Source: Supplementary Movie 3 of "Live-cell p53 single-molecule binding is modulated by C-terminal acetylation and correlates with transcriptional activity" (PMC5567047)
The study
The authors track single molecules of p53, a tumor suppressor, in living human cells, with or without DNA damage by ionizing radiation, and compare p53 binding to chromatin with transcription of its target genes.

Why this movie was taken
It is an example of how the authors pick out bound molecules using kymographs (position plotted against time), where an immobile molecule appears as a straight segment parallel to the time axis. The cells are MCF-7/6/Hp53, a human breast cancer line stably expressing HaloTag-p53, sparsely labeled with the fluorescent ligand HaloTag-TMR (greyscale). Yellow marks highlight molecules identified as bound; the meaning of their different widths is not stated. The cyan outline is not explained but probably marks the nucleus. The caption does not say whether this cell was irradiated. Inclined illumination, 5 ms exposures, 10 frames per second, shown at 30; the clock runs from 0.0 to 29.9 s. No scale bar.

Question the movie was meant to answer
Which p53 molecules stay in place, and for how long?

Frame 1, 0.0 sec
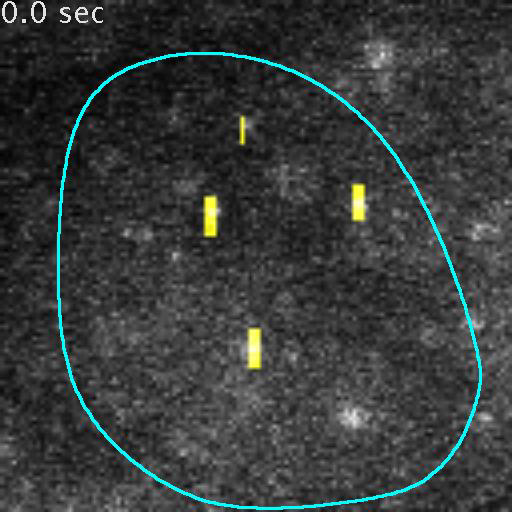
The p53 molecules in this breast cancer nucleus are divided between moving through the nucleoplasm and being held on chromatin. p53 acts mainly as a tetramer: its core domain recognises response elements in target genes such as CDKN1A (p21) and MDM2, while its basic C-terminal tail binds DNA with little sequence preference. In unstressed cells MDM2 keeps p53 scarce; radiation damage stabilises and modifies it. Only a few HaloTag-p53 copies carry TMR, so each spot probably reports one labelled subunit, perhaps within a tetramer whose partners are unseen.

The experiment asks how long each molecule stays put. A bound p53 should hold its place across successive 0.1 s frames, whereas a free one should leave within a frame or so. A lost spot could mean release, bleaching or movement out of focus.

At the start, four molecules inside the probable nucleus are already scored as bound, three sitting on compact bright signals and the narrowly marked one beside a faint signal. That call rests on their persistence over time, which one frame cannot show. A bright unmarked spot in the lower nucleus shows that brightness alone is not the criterion. The surrounding haze is probably out-of-focus or moving p53 plus autofluorescence; spots outside the outline could be cytoplasmic p53 or nonspecific signal.

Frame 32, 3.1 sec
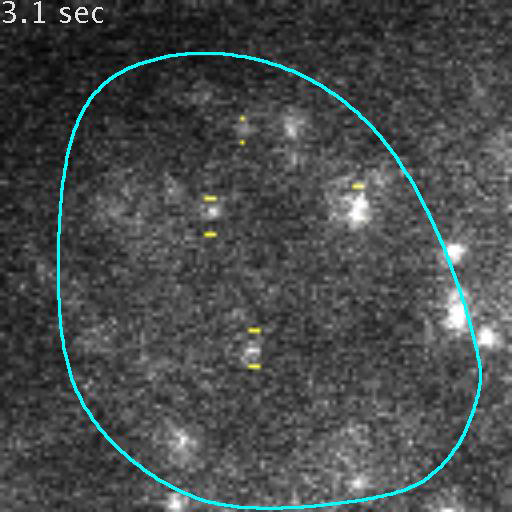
The four marked p53 molecules stay held in place for about 3 s, far longer than free p53 would. In other cells diffusing p53 moves at about 1 to 5 µm²/s (PMC10575952), which would carry it roughly 0.6 to 1.4 µm in one 0.1 s interval. Each site keeps a spot in nearly every frame, though brightness flickers, including the faint one under the narrow mark. They most likely sit on chromatin, where a tetramer's multiple DNA contacts would slow escape. Since all were already bound at the start, 3.1 s is a minimum dwell, and position alone cannot separate a response element from nonspecific DNA.

The unmarked signals behave differently: the bright lower-nuclear spot is lost within about 1 s, while others appear and vanish elsewhere. The largest, some blurred, are probably clusters or dye-laden bodies moving through focus rather than single p53 molecules. One may now overlap the right-hand bound site, which suddenly brightens and broadens, so this need not mean more p53 is binding. Bright bodies at the nuclear edge do not demonstrate import.

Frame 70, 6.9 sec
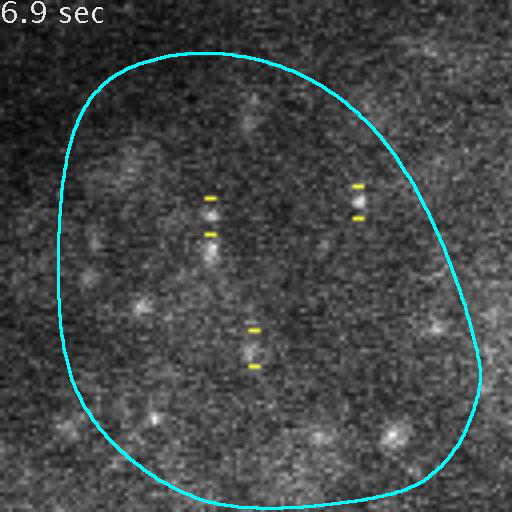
The scoring of one p53 molecule stops, but its signal does not leave. The narrow mark on the uppermost site is last present at 6.2 s. For at least the next half second the spot there is as bright as before and lies in the same place, within the scatter it showed while marked; only at 6.9 s is it dim and smeared. This p53 has therefore probably stayed on its chromatin site for the full 6.9 s, and the end of the mark is not release. A faint molecule such as this may simply have dropped below the scoring criterion.

The other three p53 molecules have also been held for at least 6.9 s. Their spots dim and recover in place, as the lower site does around 5.6 s and the right-hand one around 6.3 s. Dye flicker or small focus changes explain this more simply than repeated exchange of rare labelled molecules.

The right-hand site is back to a compact spot by 3.2 s, supporting a passing body rather than added p53. The new spot just below the left-hand site is unmarked and was absent at 6.3 s, so its binding is unproven.

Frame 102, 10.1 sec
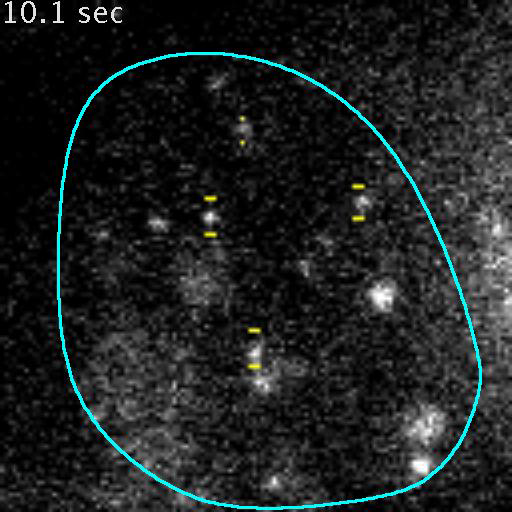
The uppermost p53 is scored as bound again from 9.6 s, but its spot never left. Through the whole unmarked gap from 6.3 to 9.5 s a signal stays on the same site in every frame, as bright as while it was marked and wandering no more. One p53 held on chromatin throughout is much the simplest reading; release followed by rebinding at the same place would probably have left a dark interval. The break belongs to the scoring of a faint molecule rather than to p53.

All four molecules have thus probably been held for at least 10.1 s. Earlier work in living cells found two p53 residence times, about 0.33 s and about 3.5 s, with mutants linking the longer one to target sites (PMC7037437). These four belong to the long-lived tail, as expected for stable DNA contacts, though duration alone does not identify a response element.

A bright body overlaps the right-hand site at 9.0 s and is gone by 9.6 s, leaving the original compact spot: another passer-by rather than added p53. The darker background at 10.1 s is probably rescaled contrast, not loss of nuclear p53.

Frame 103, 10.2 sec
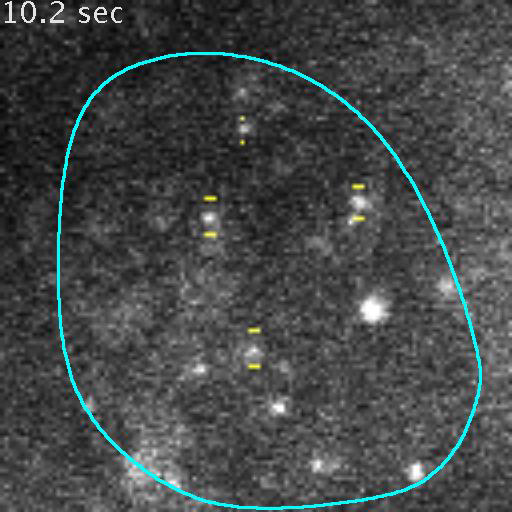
This single 0.1 s step shows bound and mobile p53 side by side. All four scored molecules keep their places, while much of the unmarked signal turns over. The hazy patch near the lower right nuclear edge, the spot left of the left-hand site and the one just below the lower site are gone from their positions, and new spots appear elsewhere. Some could be the same molecules displaced, but at this frame rate free p53 probably moves too far to be matched with confidence. The small signal beside the right-hand site is new and has not yet shown persistence.

The large bright body behaves differently again: it probably shifts only a short way and becomes rounder. That suits a slow cluster or dye-laden body more than one freely diffusing p53, though its identity across the step is assumed. The bright spot at the lower nuclear edge barely moves yet is unscored; one step cannot establish binding. The background's immediate return favours rescaled contrast over p53 loss.

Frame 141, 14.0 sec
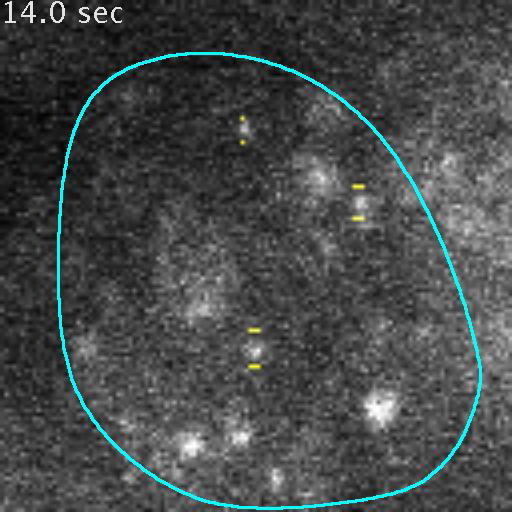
The left-hand p53 molecule is lost from its site in a single 0.1 s step. Its spot is at full brightness at 11.6 s and at background by 11.7 s; the mark ends slightly later, at 11.9 s. It was therefore held for at least 11.6 s. Loss in one step without gradual fading is what a single dye should give, though bleaching would look the same as release from chromatin. A small spot lies just off the old position at 12.1 s and is gone by 12.7 s; because the site had already been empty for several frames, a passing molecule is likelier than the same p53 hopping away.

The lower, right-hand and uppermost p53 molecules have now been held for at least 14.0 s. The lower one dims to less than half at 12.7 s and recovers in place, and the right-hand one keeps its own spot while a bright body passes beside it. The uppermost stays faint but steady.

The unscored lower-edge spot is lost by 10.8 s, so its brief stillness was not lasting binding. The large body gives way to broad haze nearby, probably by leaving focus.

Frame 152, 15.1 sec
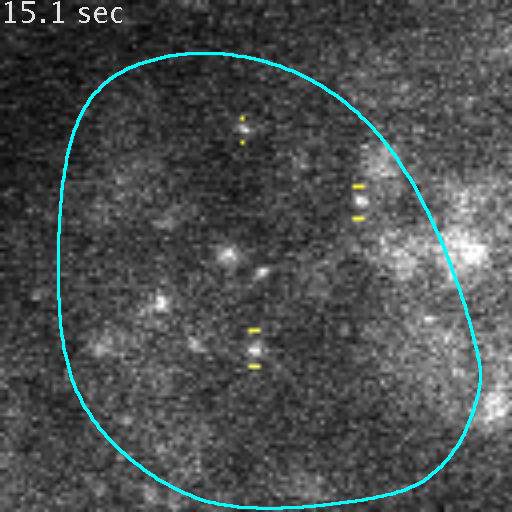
Three p53 molecules, the lower, right-hand and uppermost ones, have now stayed at their chromatin sites for at least 15.1 s. The lower spot dims by about a quarter at 14.6–14.7 s and is fully back in the same place by 14.9 s, but it never falls to background. That favours a small focus change or ordinary dye flicker, and gives no sign of release and replacement by another rare labelled molecule.

The right-hand p53 keeps its own spot while bright unmarked signals lie beside it from 14.6 to 14.9 s. Their absence by 15.1 s argues against lasting association at that site.

Between these extremes, unscored spots near the nuclear centre and to its left linger within small areas from 14.6 to 15.1 s, shifting between frames. If each is one p53, it may be slowed by brief, nonspecific DNA contacts; slow clusters or successive different molecules remain possible. A much fainter unscored signal near the lower-left nuclear edge has held almost the same place since about 12.7 s. It may be p53 bound just out of focus, so the marks need not include every held molecule.

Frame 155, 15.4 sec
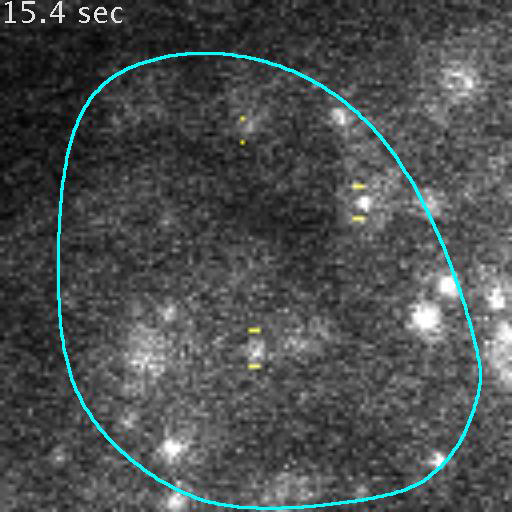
Three long-held p53 molecules stay on chromatin while briefly slowed signals nearby disperse. The right-hand p53 remains compact and has now been held for at least 15.4 s. The lower one keeps a steady signal from 15.2 to 15.4 s. The uppermost p53 dims by about a third and blurs slightly at 15.4 s, although it is still scored. Dye flicker, a small focus change or local chromatin motion could explain that, so it does not show release.

Two unscored spots left of the lower site hold nearly the same places from 15.1 to 15.2 s, then are lost by 15.3 s, when haze lies near the upper one. If they are single p53 molecules, this suits brief, weak DNA contacts, though bleaching or defocus remains possible.

Near the right nuclear edge, a large bright body appears at 15.3 s, and two bodies lie nearby by 15.4 s. The main body gives at least two to three times the light of the bound right-hand p53, and the display clips it, so it is probably a cluster or dye-laden body entering focus rather than one labelled molecule. Whether one body moved or split is unclear.

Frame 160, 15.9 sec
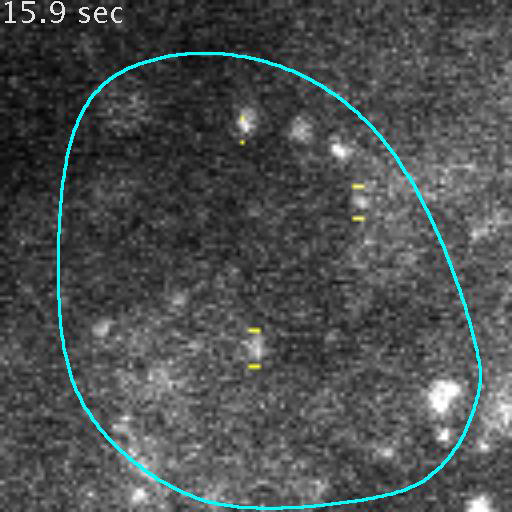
The three long-held p53 molecules remain on chromatin, now for at least 15.9 s, and the faint uppermost one regains its focus. The uppermost p53, dimmer and blurred at 15.4 s, is a small spot at its site again from 15.5 to 15.8 s, favouring defocus or local chromatin motion over release. Its sudden brightening and broadening at 15.9 s comes as two unmarked spots appear nearby, so a passing molecule or body may overlap it; one frame does not show more p53 binding. The lower p53 drops to roughly half its usual brightness at 15.6 s and recovers in place by 15.7 s. It does not go dark, so a focus change or ordinary flicker fits better than a dye switched off.

Unmarked signals left of the lower site crowd together, form an elongated patch at 15.7 s and thin out by 15.9 s. Several slowed molecules or a loose cluster could produce this, but none holds a fixed position. The two bright bodies at the right nuclear edge are gone by 15.5 s, and others appear farther down, showing rapid turnover rather than attachment to chromatin.

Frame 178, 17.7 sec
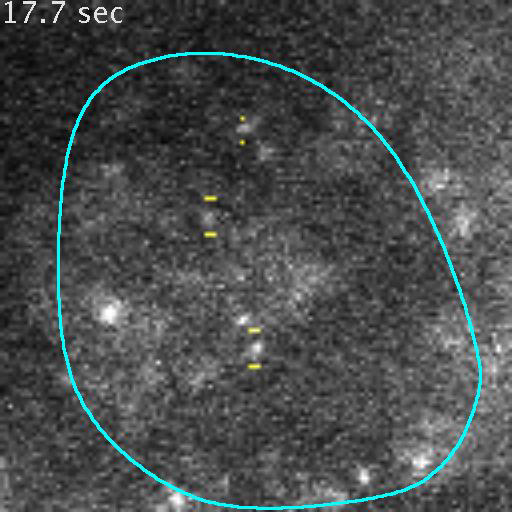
The right-hand p53 molecule is lost in one step as the left-hand site begins to hold p53 again. The right-hand spot is at full brightness at 17.3 s and at background by 17.4 s, so it was held for at least 17.3 s; its mark ends at 17.6 s. The abrupt loss suits either release or bleaching of a single dye. The unmarked spot beside it at 16.5 and 16.8 s shifts and is lost by 17.1 s, so it probably only lingered there.

The left-hand site, empty since 11.7 s, is scored as bound again from 16.5 s. A spot is clearly above background only from 17.1 s, in the old place to well within its own width but little more than half as bright as the first. A second labelled p53 captured at the same chromatin locus fits this, as does the first molecule emerging from a dark state. The long-held molecules have shown no comparable dark gap, which makes the dark state the less likely choice.

The lower p53 dims and recovers in place, now held for at least 17.7 s. The uppermost p53 is small and faint again by 16.2 s, supporting a passing body at 15.9 s.

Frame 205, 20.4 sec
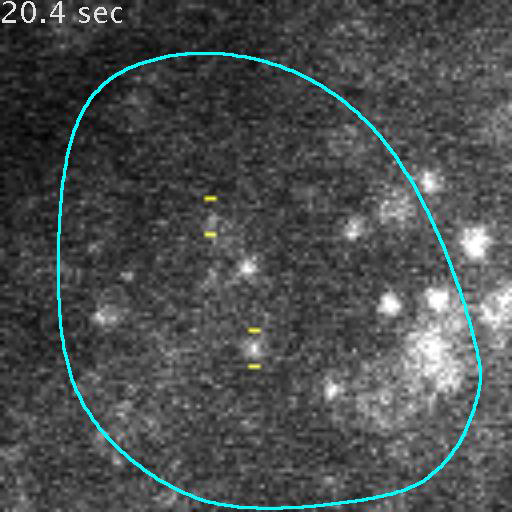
The uppermost p53 is lost, while two other p53 molecules stay on chromatin. Its spot falls to background at 17.8 s, returns weakly at 17.9 s and is gone at 18.0 s, when the mark also ends. Because its signal had been present since the start, this molecule was held for almost 18 s, far longer than its second scored stretch of about 8.4 s. No signal lingers beside the site. That fits complete release, but bleaching or defocus would look the same.

The lower p53 has now been held for at least 20.4 s. It is brightest near 18.2 s and only moderately dimmer at 18.6 and 19.5 s, so nothing suggests it left. The left-hand p53 has been scored again for about 4 s and stays dim but visible in nearly every frame, with a compact spot at 19.5 s, which supports renewed capture there. An unmarked spot just below it at 19.5 s is gone by 20.0 s.

Bright bodies and haze gather at the right nuclear edge by 20.4 s, on both sides of the outline. They are probably clusters or dye-laden bodies, perhaps cytoplasmic ones above or below the nucleus, rather than p53 massing on chromatin.

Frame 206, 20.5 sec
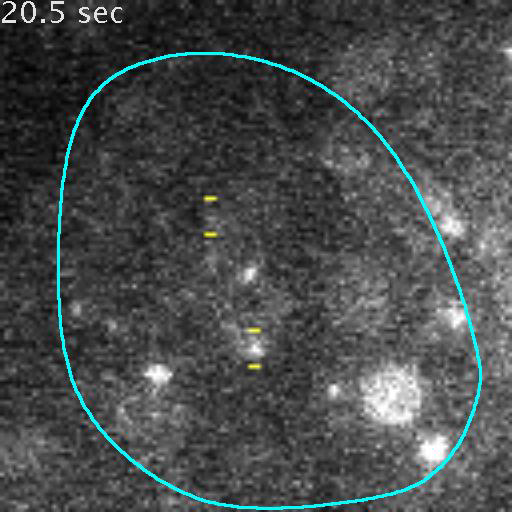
The lower p53 molecule stays on chromatin, now for at least 20.5 s, while most of the signal near the right nuclear edge turns over within 0.1 s. The p53 at the left-hand site is still scored and dim, though its signal remains above the background. It has dimmed like this before and recovered, so release cannot be called from one frame.

Two unscored spots show intermediate behaviour. The one beside the large disc almost keeps its place, and the one between the two marked sites shifts only slightly. If these are single p53 molecules, free diffusion would probably have carried them farther, so they may be slowed by brief DNA contacts, but one step cannot establish binding.

The edge bodies and haze are replaced by a broad, round disc and by bodies in new places. This rapid turnover supports the view that p53 was not massing on chromatin there. The disc is probably a bright cluster or dye-laden body blurred by defocus, so its width need not be its real size.

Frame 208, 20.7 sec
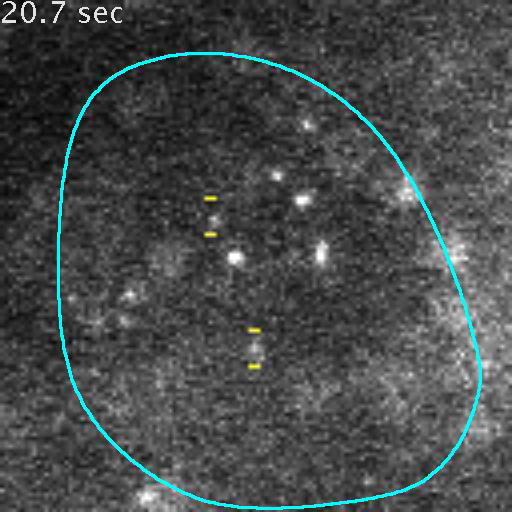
Both scored p53 molecules remain in place. The one at the left-hand site stays dim but above background from 20.5 to 20.6 s and is slightly clearer at 20.7 s, so it was not lost. The lower p53 has now been held for at least 20.7 s: its signal stretches at 20.6 s, then dims a little in place, perhaps through local chromatin motion or a molecule passing close by.

The unscored signal between these sites creeps rather than stays. It is joined by a close neighbour at 20.6 s, and one bright spot remains slightly displaced at 20.7 s. If this is p53, it is probably slowed by weak, transient DNA contacts, though which of the pair survived is unclear. The spot beside the disc is lost by 20.6 s, so its brief stillness was not lasting binding.

The disc gives way to smaller patches and then haze, as expected for bodies leaving focus. Several compact spots appear in the upper nucleus at 20.7 s, but none has yet shown persistence.

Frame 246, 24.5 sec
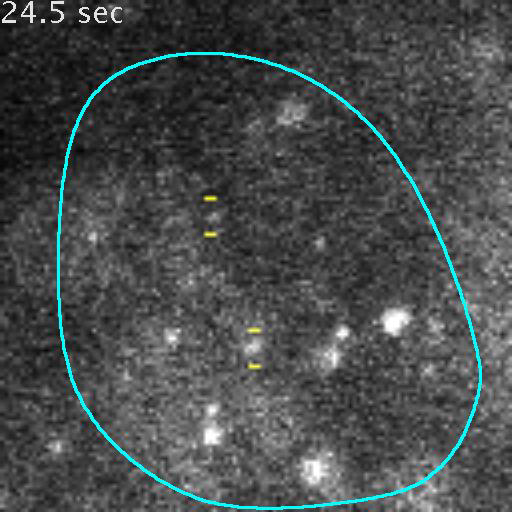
Two p53 molecules remain on chromatin. The lower one has now been held for at least 24.5 s, and the left-hand site has been scored again for about 8 s. The lower p53 dims at 22.6 and 23.2 s without going dark, then is sharp and bright in place at 23.9 s. The left-hand p53 is dimmer but stands above background in almost every frame, so its binding rests on the signal as well as on the scoring. If the lower signal is one p53, its TMR has survived some 245 exposures, so early bleaching need not explain every shorter episode, although bleaching is random.

No new site is scored, and the compact spots seen in the upper nucleus at 20.7 s are gone from their places by 21.3 s. Most visits evidently do not become lasting binding.

Right of the lower site a bright spot is seen in nearly every frame from 23.0 to 24.5 s, wandering within a small area, and a second one beside it comes and goes. If the brighter signal is one object, it is a slow p53 or a slow cluster; anchored p53 would hold its place better.

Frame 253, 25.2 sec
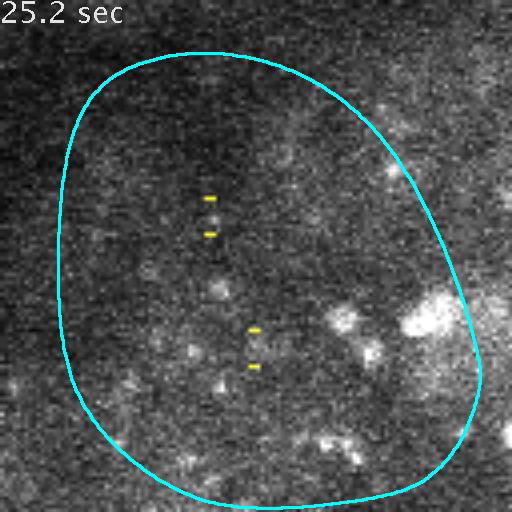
Two p53 molecules remain on chromatin, the lower one now held for at least 25.2 s and the one at the left-hand site scored again for almost 9 s. The left-hand p53 brightens and becomes a compact spot at 24.7 and 24.8 s, giving firmer support for binding than its earlier faintness. It is dimmer from 25.0 s, slightly off-centre but still above background. The lower p53 dims more strongly and is only a faint smear by 25.2 s; its history favours focus change or flicker over release.

The wandering signal right of the lower site stays within a small area throughout, while its companion is lost at 24.6 s and other neighbours come and go. It could be locally confined p53 or a slow cluster, but it moves and changes size too much to show fixed binding. A fainter unscored spot near the left nuclear edge does hold its place, in most frames from 23.9 to 24.9 s, and may be a short stay of p53 on chromatin.

A broad edge body at 25.0 s is gone by 25.1 s, and a brighter lobed body appears at 25.2 s. These are probably clusters or dye-laden bodies crossing focus, not sudden p53 recruitment.

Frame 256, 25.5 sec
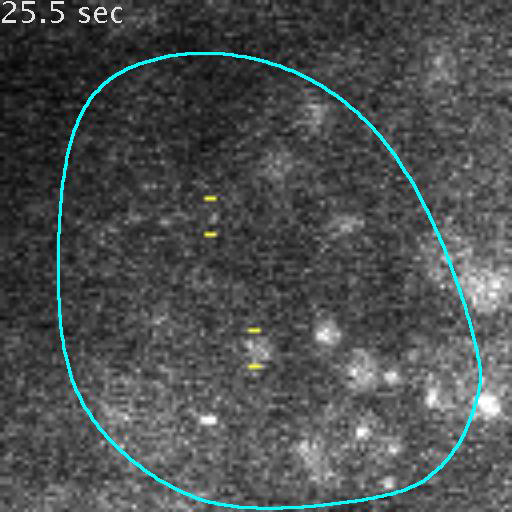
Two p53 molecules are still scored as bound, the lower for at least 25.5 s and the left-hand one for about 9 s in this episode, but both are weakly seen. The left-hand p53 is dim and slightly off-centre from 25.3 to 25.5 s, without disappearing. The lower p53 falls close to background at 25.3 s, its dimmest so far, then gives way to a broad haze at 25.5 s. A passing molecule or defocus could explain that, so this frame alone cannot confirm that the original p53 remains.

Unscored signals show several degrees of slowing. One compact spot in the upper right nucleus holds its place from 25.3 to 25.4 s and is gone by 25.5 s, consistent with a brief DNA contact, bleaching or defocus. A small spot below the lower site appears to creep over successive frames, if it is one object. The body right of that site also drifts, supporting a slow cluster over anchored p53. The large edge body is lost by 25.3 s, again suggesting passage through focus.

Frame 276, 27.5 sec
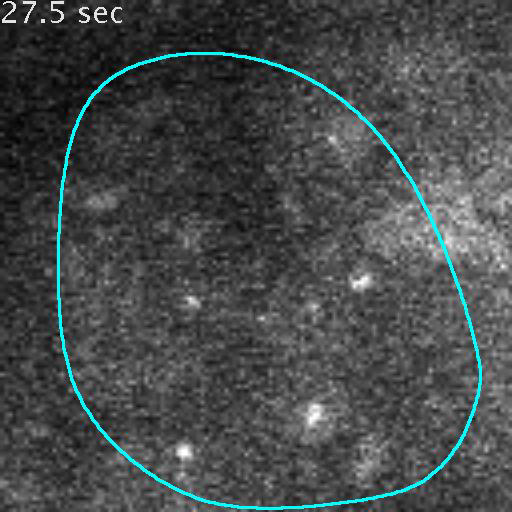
The last two scored p53 molecules reach the end of their binding, leaving no marked site by 27.5 s. The left-hand p53 dims at 25.8 s, recovers in place, is last clear at 26.3 s and is at background by 26.5 s; its mark ends at 26.6 s. Its second episode was scored for 10.1 s. The lower p53 is bright and in place again at 25.7 s and at 26.2–26.3 s, easing the doubt raised at 25.5 s. At 26.4 s it drops to background, and afterwards only a weak, ragged signal remains until its mark ends at 27.3 s. Present from the start, it was firmly held for 26.3 s and scored for 27.3 s, the longest of all. The late half-bright signal could be the same p53 leaving focus or loosely held, or a passing molecule. Release or bleaching could explain either final loss.

Labelled molecules still visit this nucleus without being scored. The signal right of the lower site lingers until about 27.0 s, then leaves that place by 27.2 s, suiting confined p53 or a slow cluster. Bound but unlabelled p53 would remain invisible.

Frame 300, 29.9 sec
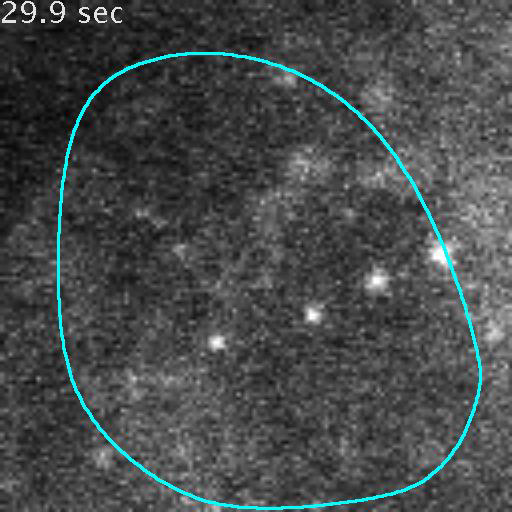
With no p53 scored as bound through the end of the movie at 29.9 s, the nucleus still contains as many compact visiting signals as before, so labelled p53 has not run out. One compact spot roams close around the old left-hand site from 27.9 to 28.7 s, crossing the site itself at 28.4–28.5 s, and is gone by 28.8 s. If it is one p53, it moves far more slowly than free p53 should, as repeated brief DNA contacts would cause, yet it does not settle. Three compact spots lie inside the nucleus at 29.9 s. The leftmost occupies a position also lit at 29.5–29.6 s but empty at 29.7–29.8 s, so continuous binding is not shown. Another signal, right of centre, lingers within a small area from 28.7 to 29.1 s and then becomes hazy.

At the right nuclear edge, a bright body lies beside a ring-like disc at 29.5 s. That supports defocused bodies rather than p53 recruitment.

Overall, four sites gave six scored episodes, which the signals reduce to five stays, because the uppermost p53 never left between its two. The stays last from about 10 s to about 26 s. Four molecules were already bound at the start, and bleaching could end any stay, so the values are lower limits. The movie shows prolonged p53 retention, not transcription.

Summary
P53, probably as a tetramer, searches the nucleus by diffusing and briefly touching DNA, and some contacts become stable. Sparse TMR labelling lets single held molecules stand out from moving ones, most of which leave their place within a frame or so. At 0.0 s four molecules were already scored as bound. The left-hand one was lost in a single 0.1 s step at 11.7 s and the right-hand one likewise at 17.4 s, as expected for single dyes. The uppermost lost its mark from 6.3 to 9.5 s, yet its spot stayed in place at the same brightness throughout and was lost only near 18 s. The left-hand site was scored again from 16.5 s, showed a dimmer spot from 17.1 s, and emptied by 26.5 s. The lower one held firmly until 26.3 s, with a weak signal until its mark ended at 27.3 s. Unmarked labelled signals stayed as numerous to the end.

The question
Largely answered for this nucleus. Four sites held p53 in six scored episodes: 0–6.2 and 9.6–18.0 s (uppermost), 0–11.9 and 16.5–26.6 s (left-hand), 0–17.6 s (right-hand) and 0–27.3 s (lower). The signals themselves show five stays of about 18 s (uppermost), 11.6 and 9–10 s (left-hand), 17.3 s (right-hand) and 26 s (lower). These are long compared with the 0.33 and 3.5 s residence times found for p53 in other live-cell work (PMC7037437), and this movie was chosen to illustrate bound molecules. They are not true residence times: four molecules were bound before recording began, and bleaching or defocus could end any stay. The marks may miss faint held molecules, such as one near the lower-left nuclear edge at about 12.7–16 s. One cell of unstated irradiation status cannot show a damage effect or link binding to transcription.

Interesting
1. The uppermost p53 was scored as two episodes although its signal never left the site. Faint molecules can therefore be cut into shorter dwells, which would bias residence times downward; confidence is high for this molecule. Scoring simulated and H2B-bound spots of different brightness would show how often this happens.

2. The left-hand site was truly empty for about 5 s and then held p53 again, within a fraction of a spot width of the old position and a little over half as bright. TMR can switch to dark states (PMC11301680), but no long-held spot here went dark for even half a second, so a second molecule at a favoured locus seems likelier; confidence is moderate with one case. Two-colour sparse labelling, with HaloTag-H2B blinking controls, could separate these.

3. Some unscored signals moved slowly without settling, as right of the lower site at 23.0–27.0 s and around the old left-hand site at 27.9–28.7 s. They could be p53 slowed by nonspecific DNA contacts, or slow clusters; confidence is low. In other cells p53 reaches the bound state far more often from a slow-moving state than from a fast one (PMC10575952). Faster tracking of p53 lacking its C-terminal tail or carrying a core-domain mutation, plus ligand-only control cells, could distinguish them.

